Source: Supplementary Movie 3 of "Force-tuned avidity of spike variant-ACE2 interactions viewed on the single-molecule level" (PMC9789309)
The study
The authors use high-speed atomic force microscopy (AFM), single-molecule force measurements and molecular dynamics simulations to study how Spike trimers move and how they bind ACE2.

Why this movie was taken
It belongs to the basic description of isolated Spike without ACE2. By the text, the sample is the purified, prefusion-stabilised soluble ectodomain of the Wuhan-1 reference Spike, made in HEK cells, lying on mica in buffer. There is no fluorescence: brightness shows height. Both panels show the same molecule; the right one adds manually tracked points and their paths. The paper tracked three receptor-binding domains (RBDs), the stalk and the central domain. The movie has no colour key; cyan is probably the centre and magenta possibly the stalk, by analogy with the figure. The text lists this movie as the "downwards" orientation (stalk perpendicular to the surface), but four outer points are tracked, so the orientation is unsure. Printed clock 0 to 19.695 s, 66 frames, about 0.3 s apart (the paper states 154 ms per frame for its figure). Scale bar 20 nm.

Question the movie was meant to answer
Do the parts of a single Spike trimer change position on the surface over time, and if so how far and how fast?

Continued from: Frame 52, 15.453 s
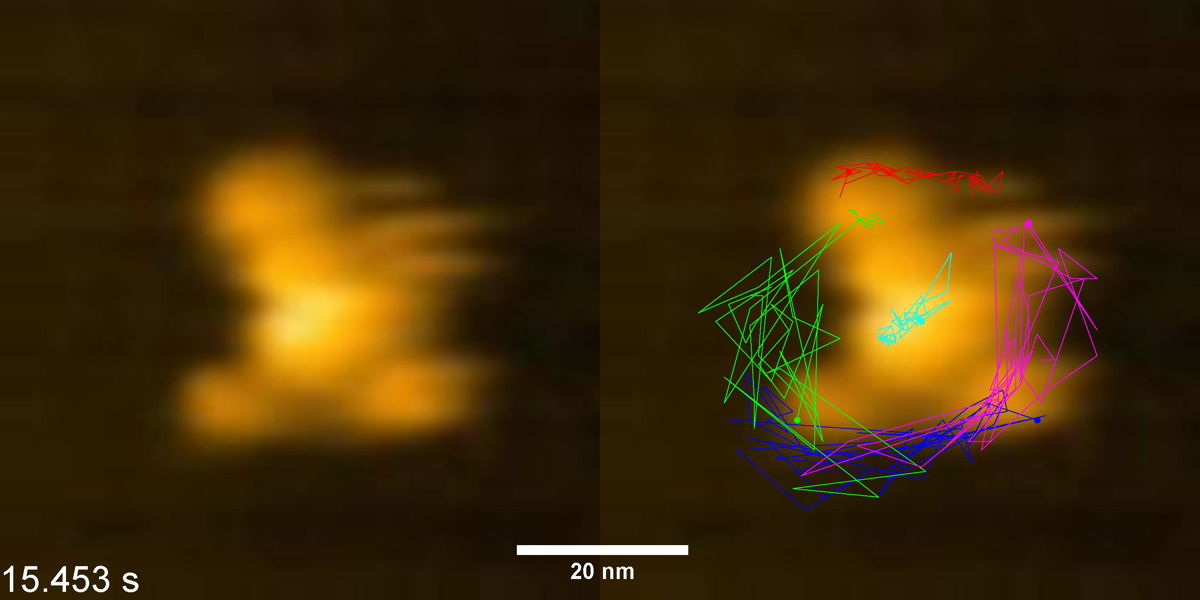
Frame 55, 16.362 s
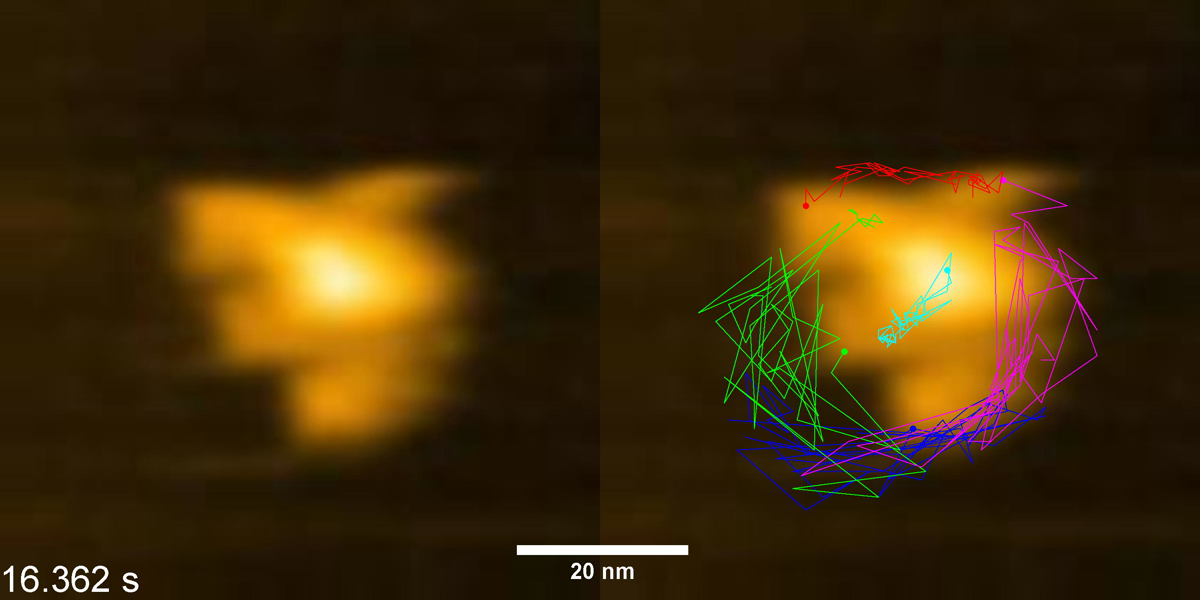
The trimer pivots again in the same sense as before, with the core and outermost lobe turning as a linked pair; this time they do not recover. The core shifts about 7 nm in steps toward the side where the streaky arm lay, while the lobe moves about 6 nm away from its place on the other side, most of it in the first step. Their separation stays near 17 to 20 nm and their axis turns roughly 40 degrees. The repeat supports a jointed linkage on weak mica contacts. The core, which looked low at 15.453 s, regains height from 16.059 s and is among its tallest by 16.362 s, perhaps because it tilts or another domain rests against it.

The other parts do not follow a common rotation. One flanking lobe swings beneath the core at 15.756 s and returns close against its side by 16.059 s. The other holds until 15.756 s, then moves about 7 and 10 nm to the position beneath the core, so the flanking pair's suggested adhesion was brief; swapped tracks beneath the core are possible. The former streaks give way to broader mass beside the core, then a thin arm that extends and shortens, probably still mobile. Tip pushing could contribute, especially to the ragged edges.

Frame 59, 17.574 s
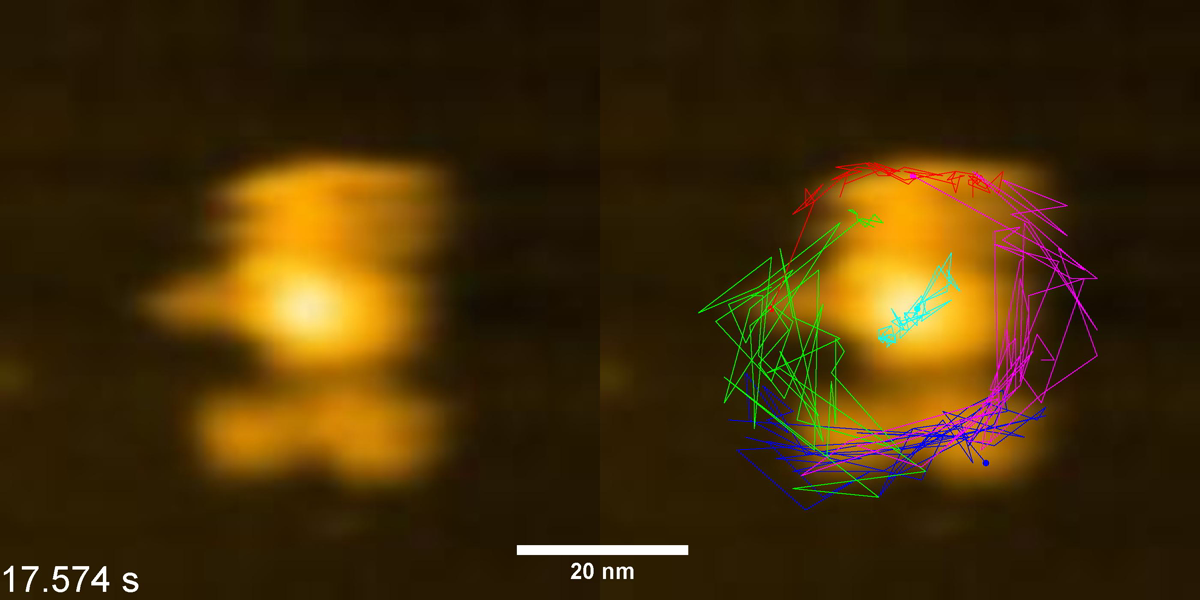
The trimer reorganises in its last step: its core, displaced since the previous pivot, slides back about 5 nm toward its earlier place. The "did not recover" reading in the last note therefore holds for the core only until 17.271 s. Before that, the outermost lobe merely rocks 3 to 5 nm. By 17.574 s it is tracked about 14 nm away as a thin spike on the core's flank, still 17 to 18 nm from the centre, which fits a tethered part losing its surface hold and swinging on its neck.

However, another arm, which had been shuttling 10 to 17 nm per frame, is placed about 23 nm away in the broad mass above the core, near the lobe's original site. That mass could instead be the lobe returning, with the two tracks swapped.

Opposite, two parts merge into a streaky foot at 16.968 s, pull in, then separate into two rounded lobes joined to the core only by a faint, low zone. Their links are probably thin or mobile, though tip forces could contribute.

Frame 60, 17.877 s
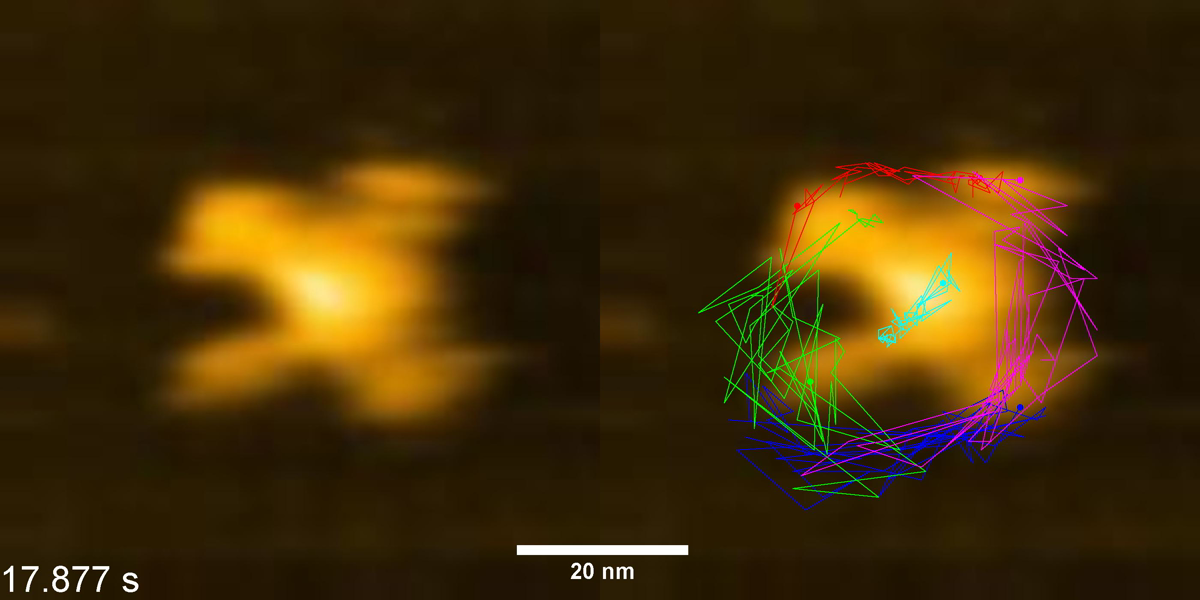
The trimer reopens into a four-armed spread, close to the splayed form seen at 8.484 s, which suggests that this is a state it can revisit rather than a one-way loosening. The thin spike on the core's flank is gone. The outermost lobe is now tracked about 12 nm away, near its earlier sector, as a broad, raised domain joined to the core by a thick bridge and about 19 nm from the centre. Its loss of hold was therefore probably brief.

The mass beside the core has split, leaving a second arm about 12 nm from its last position as a detached streak, probably on a thin or moving link. Keeping the tracks as drawn needs shorter steps here than swapping them, but does not settle the previous frame's ambiguity.

On the opposite side, both lobes move by roughly 7 to 8 nm toward the core's side and regain visible links, so their near-separation was not breakage. Because the core moves the same way, their distance from it falls by no more than about 3 nm: the gap closes mainly through regained contact and a shared shift. The core's summit moves about 2 to 3 nm, and its tracked centre about 4 nm, so independent swinging still accounts for most of the change, though tip pushing could contribute.

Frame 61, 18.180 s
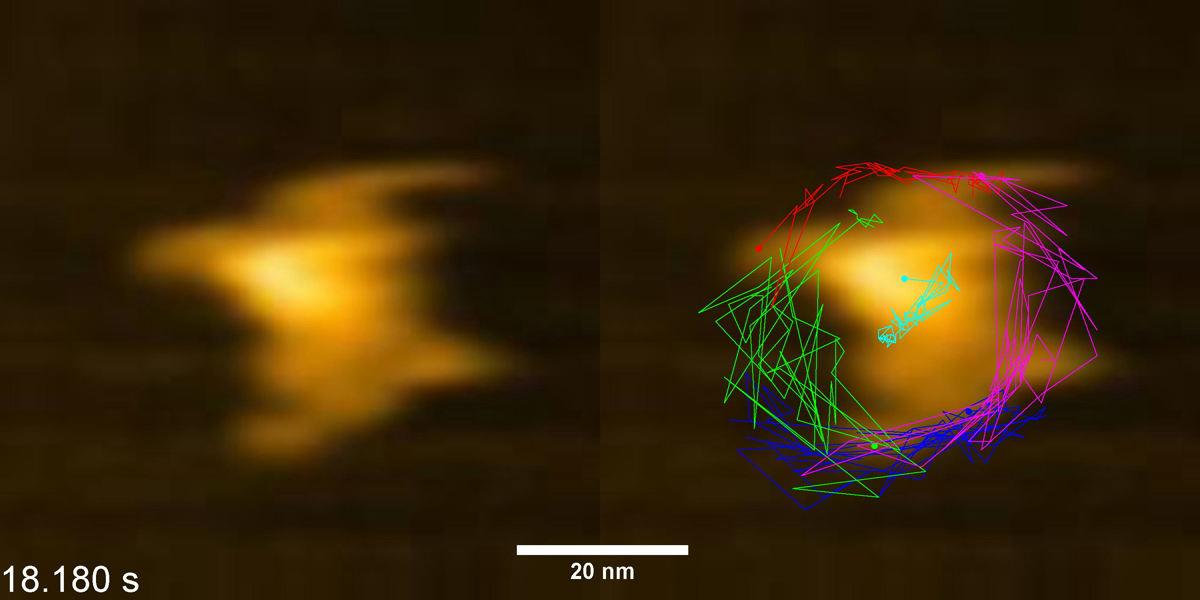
The trimer's core and two of its arms slide together, while its other two outer parts swing on top of that shift. The core moves about 4 to 5 nm toward the outermost lobe's side. The previously detached arm moves with it by nearly the same step, keeping about 15 nm from the core, and a broad base now joins its streak to the body. One opposite lobe shifts about 6 nm the same way. Shared motion suggests that weak mica contacts let the body slip, though stage drift or tip pushing could mimic it.

The outermost lobe moves about 7 nm and thins to a spike, so the hold it regained at 17.877 s was brief; some of its mass may now rest against the core. The other opposite lobe swings furthest, about 10 nm, beneath the core, where the pair merges into a low, broad foot. An untracked spike beside this foot is probably a loose part caught mid-scan. The open four-armed spread thus lasted about one frame.

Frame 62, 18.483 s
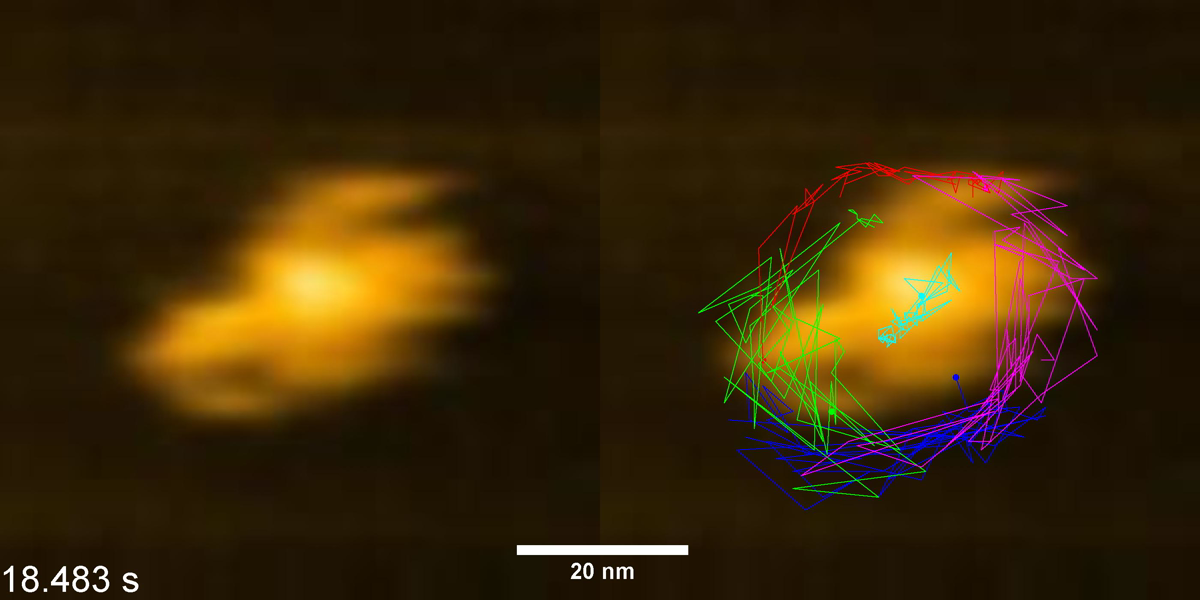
The trimer swings two outer parts onto the same flank while the parts beneath its core fold inward. The thin spike that carried the outermost lobe's mass is gone from its old site, and a thicker, taller arm now leaves the core roughly 12 nm further round. If this is the same part, it swung toward the foot and may have gained a better hold on mica. One part of the foot moves about 6 nm toward it from the other direction and becomes a low, separate lobe. Because the two converge, independent tethered swings fit better than whole-body rotation.

The other part of the foot draws in from about 17 to 10 nm from the centre, and the untracked spike beside it disappears. The core moves back about 3 nm, so the earlier slide is partly reversed. The arm on the far side shortens and thickens near its former site, while ragged new mass next to the core probably reflects a domain moving mid-scan, or tip pushing.

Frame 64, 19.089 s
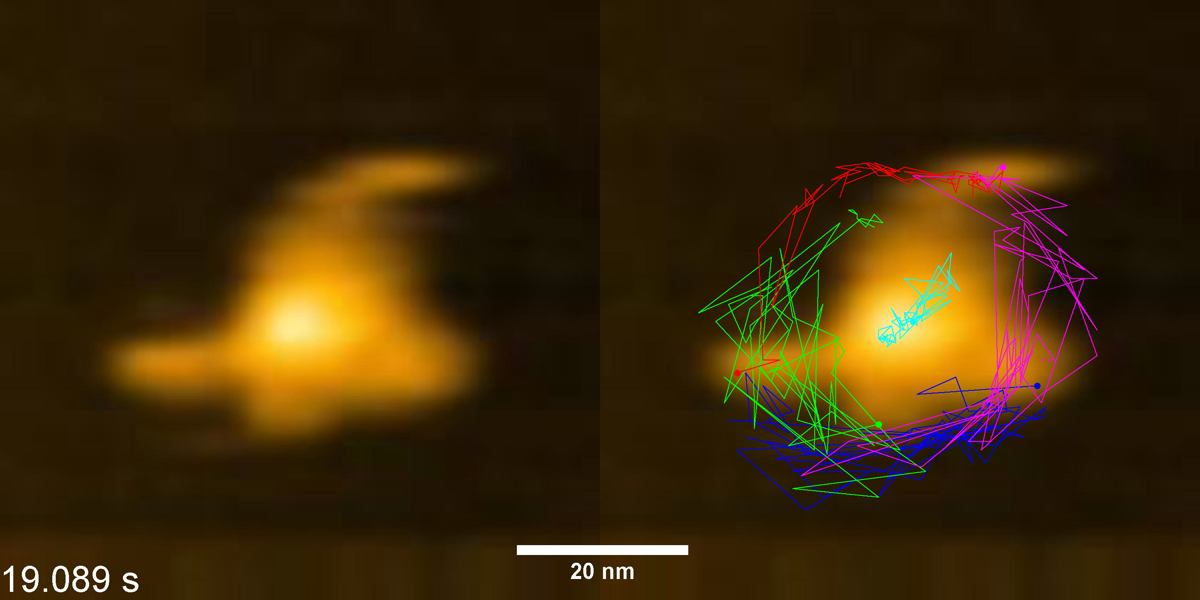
The trimer opens again into a four-armed spread as its core slips back toward the area it occupied for much of the recording. The core first shifts about 2 nm the other way at 18.786 s, then moves about 5 nm in one frame. The far-side arm keeps its tip within about 3 nm throughout, so its distance from the core grows from about 14 to 22 nm and its link thins to a faint strand. A flexible tether with a temporarily held tip fits this better than stage drift.

The outermost lobe stays on its new flank but narrows to a spike by 19.089 s, so its hold is probably only partial. Its low neighbour fills out at 18.786 s, then is tracked as a blunt bump beneath the core. The last part is tracked about 14 nm across to the opposite flank. However, the ragged mass beside the core vanishes as this lobe appears and lay closer, so swapped tracks, or tip pushing, remain possible.

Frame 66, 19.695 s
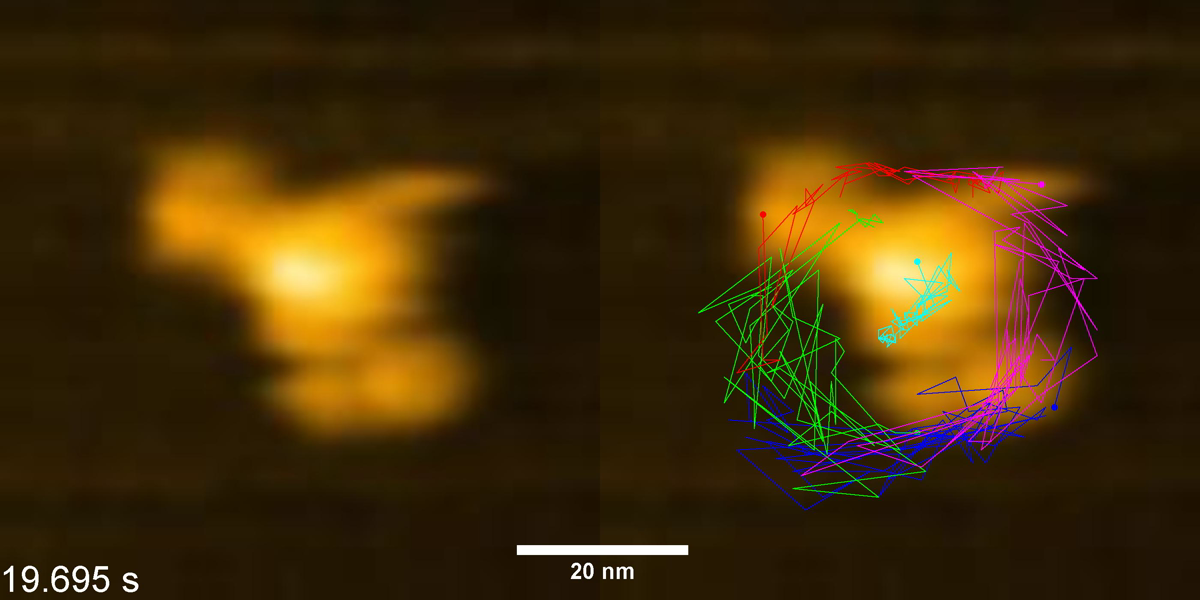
The trimer keeps its four-armed spread for one more frame, then its core slides as the outermost lobe swings back. At 19.392 s the arms form a rough cross. By 19.695 s the core's summit has moved about 4 nm, or about 6 nm in total, back toward the far side, undoing its last slip. The lobe's spike shifts about 6 nm, then jumps about 14 nm partway toward its old sector, becoming broad and raised. Its reach stays near 18 to 20 nm, again supporting a pivot on a flexible neck, and its thickening suggests renewed mica contact.

The far-side arm moves about 12 nm into a streaky mass, then returns as a spike, so its suggested tip hold was brief. The other two parts meet in a low, two-lobed foot, faintly linked to the core.

Over the recording, the core appears to wander within roughly 13 nm, a distance that probably mixes real sliding with re-centring of the frames, while its tethered parts sweep tens of nanometres around it, often within one frame. Thermal motion with transient adhesion probably explains this best, though tip pushing and swapped tracks leave true speeds and identities uncertain.

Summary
Spike's ectodomain is three protomers sharing a central S2 core and stalk, with S1 regions carrying the RBDs linked by flexible joints. Without membrane or ACE2, this trimer probably moves thermally, with weak, short-lived mica contacts setting which parts rest and which swing.

At 0.000 s it already lies spread around a tall core. Until about 6.7 s the core and outermost lobe stay nearly fixed while the thin arms sweep around; a second lobe joins them from about 3 s. Between 6.969 and 8.181 s that footing gives way: the lobe slides about 14 nm and the axis from core to lobe turns by about 70 degrees. The trimer opens into four arms at 8.484 s, folds in at 8.787 s and reopens at 9.090 s. Core and lobe then swivel as a jointed pair, partly recovering at 15.453 s and turning again by 16.362 s. Four-armed spreads return at 17.877 s and 19.089 to 19.392 s. The trimer never settles into one shape.

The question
The parts do change position, and the movie shows this clearly: compare 0.000, 8.484, 13.938, 17.877 and 19.695 s. Three of the outer parts move a median of 7 to 8 nm per 0.3 s frame; about a third of their steps reach 10 nm, and the longest is about 30 nm. The outermost lobe is about three times slower, at a median of 2 nm, and the core moves about 2 nm per step. The outer parts, as tracked, end about 20 to 40 nm from their starts.

Speed is answered only partly. Relative to the core the three mobile parts average about 30 nm/s, but in the first 12 s their displacement hardly grows between one frame (about 8 to 9 nm) and two (about 9 to 11 nm). They therefore probably explore much of their range within a frame, and such speeds are lower limits. Other high-speed AFM of Wuhan-1 Spike, sampled at 160 ms, gives about 48 nm/s (PMC13528683). Detached patches and streaks fit motion faster than the sampling, and crossing tracks may be swapped. Travel of the whole body is not answered: from about 7 to 10 s a blank border of changing width marks the scan edge, so the frames have been re-centred and the core's apparent 9 nm lurch at 8.181 s cannot be read as sliding on mica. RBD and stalk identities, tip effects and generality also remain unresolved with one molecule.

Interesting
1. The outermost lobe is the odd one out: it is the slowest outer part and keeps 16 to 22 nm from the core while travelling around it, and only it and the core loosen after 7 s. Another of the paper's movies with four outer points also shows three mobile parts and one slow one. The slow part could be the stalk or a better-adhered RBD. Moderately sure of the difference, unsure of the identity. Labelling the RBD or the stalk end with a Fab would decide.

2. Outer parts reach about 20 nm and the four-armed spread recurs. This is not peculiar to this molecule: other trimers in this study spread similarly, and published AFM finds a mean RBD reach near 20 nm on mica against about 5 nm in cryo-EM structures (PMC13528683). In that work a mutant biased to the down state stayed closed on mica, which argues against the surface alone forcing the arms open. Reversible splaying of S1 is therefore more likely than unfolding. Moderate certainty. Crosslinked trimers, other surfaces and cryo-EM of the same preparation would test it.

3. The core stays within about 2 to 3 nm until nearly 7 s, then wanders mainly back and forth along one axis. This could mean a lost surface contact leaves it rocking about a remaining one, but frame re-centring, drift or tip pushing could contribute. The turning of the core–lobe axis is safer evidence than the core's position. Low certainty. Vary tip force, rotate the scan direction, track a fixed reference particle, and measure holding times across many molecules.

